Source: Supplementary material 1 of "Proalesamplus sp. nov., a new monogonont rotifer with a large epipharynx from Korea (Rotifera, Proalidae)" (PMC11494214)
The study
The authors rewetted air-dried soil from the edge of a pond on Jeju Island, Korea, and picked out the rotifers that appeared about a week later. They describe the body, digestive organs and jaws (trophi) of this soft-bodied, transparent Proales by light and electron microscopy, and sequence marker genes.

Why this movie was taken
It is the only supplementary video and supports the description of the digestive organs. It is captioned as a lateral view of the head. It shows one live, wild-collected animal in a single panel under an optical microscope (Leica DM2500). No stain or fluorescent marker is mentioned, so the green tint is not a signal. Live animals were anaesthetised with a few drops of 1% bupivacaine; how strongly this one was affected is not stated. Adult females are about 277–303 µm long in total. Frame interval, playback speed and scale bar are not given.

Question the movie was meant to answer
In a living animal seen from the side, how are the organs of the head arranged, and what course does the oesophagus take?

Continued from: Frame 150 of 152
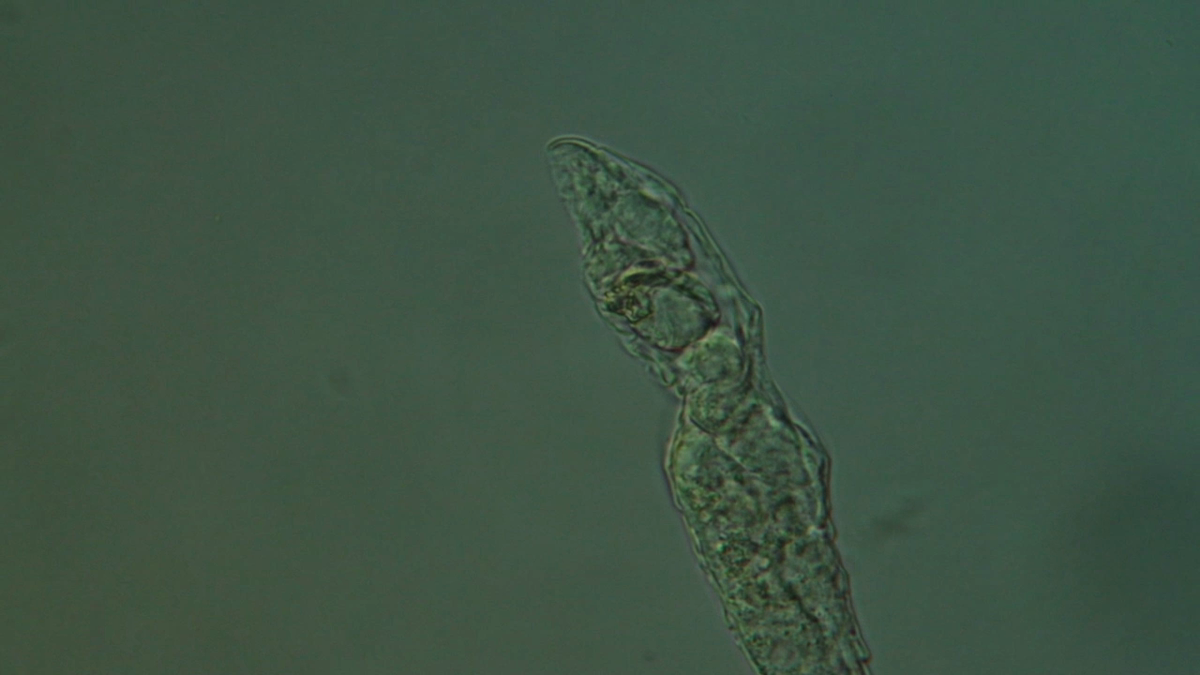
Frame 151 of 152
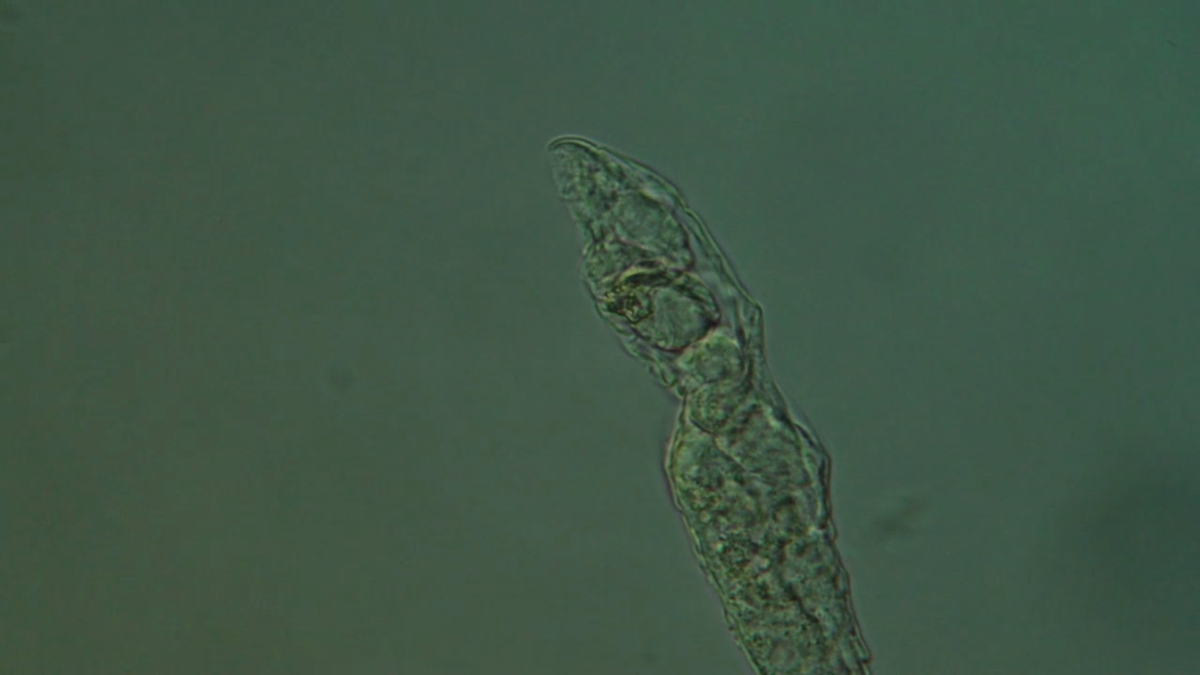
The body keeps its posture over this single-frame step. Head tip, brain, mastax, both rounded bodies and the trunk's shoulder hold their positions, and the waist keeps its width, so body-wall muscle shows no twitch and the dorsal swing has not detectably resumed. A faint change in the brightness of the surrounding water is not in the tissue.

The probable trophi keep their arrangement at the ventral front of the mastax, so chewing is still unobserved, whether because of anaesthesia or a pause.

The fringe of coronal cilia and the oesophagus both change again. The oesophagus shifts its outline along the dorsal bend and upper descent while the organs around it stay fixed, so its activity is local and probably ciliary. Its paired lines still curve inward toward the second rounded body, which makes a momentary blur less likely, but one further frame in the same focal plane is weak support. No food particle can be followed, and the stomach junction stays hidden.

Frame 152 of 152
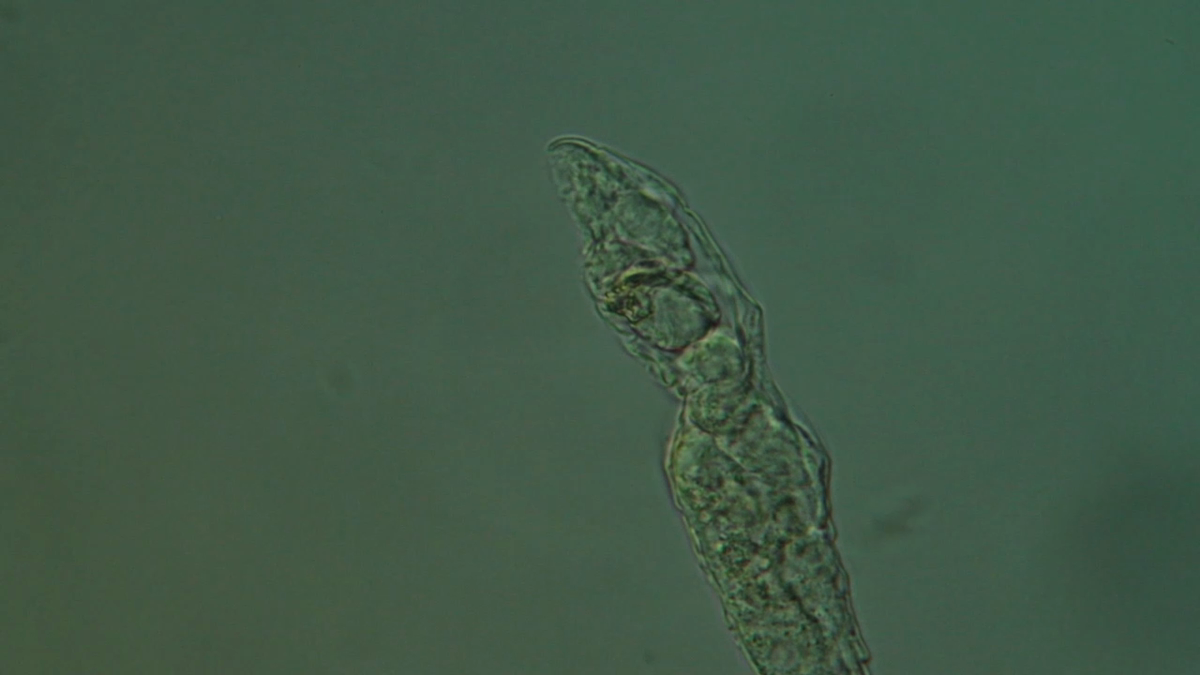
The body wall ends the movie at rest: brain, mastax, both rounded bodies and the trunk lobes keep their positions, and the waist holds its width. The probable trophi again make no stroke. The coronal fringe and the oesophagus still change shape in this last step, so the cilia outlast any visible muscle activity. Across the movie posture changed only slowly and the jaws never clearly moved, while these two sites stayed busy. That fits an anaesthetic that quiets muscle and spares cilia, but an undisturbed pause in chewing cannot be excluded.

The head organs keep one order: brain in front, mastax behind it with the probable trophi at its ventral front, then two rounded bodies leading to the granular trunk. The undulating tube leaves the region between brain and mastax, arches dorsally, bends near the dorsal body wall and descends past the first rounded body toward the waist. Its persistent course and its own activity, through stretching, turning and refocusing, make it very probably the oesophagus. Without passing food or a visible stomach junction, its ends and the direction of transport remain unseen.

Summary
This soft-bodied rotifer changes posture slowly while its cilia work without pause. It carries a compact chain of organs: brain in front, mastax behind with the probable jaws at its ventral front, then rounded bodies and the granular trunk, probably mostly stomach. In rotifers generally, the jaws process food and the oesophagus carries it to the stomach. No time scale is given, so times are frame numbers.

At frame 1 the animal was arched. It lengthened gradually until about frame 100, fastest between frames 42 and 61, and a dorsal waist formed by frame 61. Trunk organs slid rearward from a much steadier mastax. Between frames 80 and 119 it turned slowly, then from about frame 120 pivoted back as one piece until about frame 147, and rested to the end. Relaxing longitudinal muscles probably drove the lengthening; passive drift could explain much of the turning.

Two sites kept moving from the first frames to the last. The fringe on the ventral face of the head, probably the coronal cilia, kept changing as if beating, and a curved tube dorsal to the mastax undulated along its length. I saw no clear jaw stroke, food passage or twitch. This fits anaesthesia that quiets muscle and spares cilia, but does not prove it.

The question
Largely answered for the arrangement and upper course. The organ order is clear in side view: brain, mastax, rounded bodies, then trunk organs. A pigmented spot at the rear of the brain, sharp in the early frames, supports its identity; the other identities rest on position and shape. The oesophagus is very probably the undulating tube. It leaves near the brain–mastax junction, arches dorsally over the mastax, bends close to the dorsal body wall and descends past the first rounded body toward the waist and stomach. In a Korean soil Cephalodella the oesophagus likewise passes between brain and mastax (PMC10208814). Frames 61–126 show the arch best; frames 145–152 show the lower course best. A still line crossing the clear space behind the mastax is probably a separate membrane or strand. The stomach junction is hidden, and no food particle shows the direction of transport.

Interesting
1. The oesophagus stays active while the jaws are still. Its arch takes up similar shapes every three or four frames around frames 65–122, which fits cilia beating in the lumen better than slow gut contraction. I am confident of the movement, less of its cause; rapid wall contraction would look similar, and a beat faster than the frame rate would appear slowed. High-speed filming and staining for acetylated tubulin and actin could separate cilia from muscle.

2. The dorsal loop could provide slack. The space behind the mastax widened as the animal stretched (frames 1–61), so a curved oesophagus might let the trunk move away from the mastax without strain. This is speculative, since roll and focus also changed. Measuring the tube's path length in contracted and extended animals, at several focal depths, would test it.

3. A second rounded body became distinct at the waist by frame 143. It could be a second gastric gland or the front of the stomach, revealed by focus or roll. I am fairly sure it is an organ, not which one. Nuclear staining with optical sections, or tracking ingested fluorescent particles, could decide.

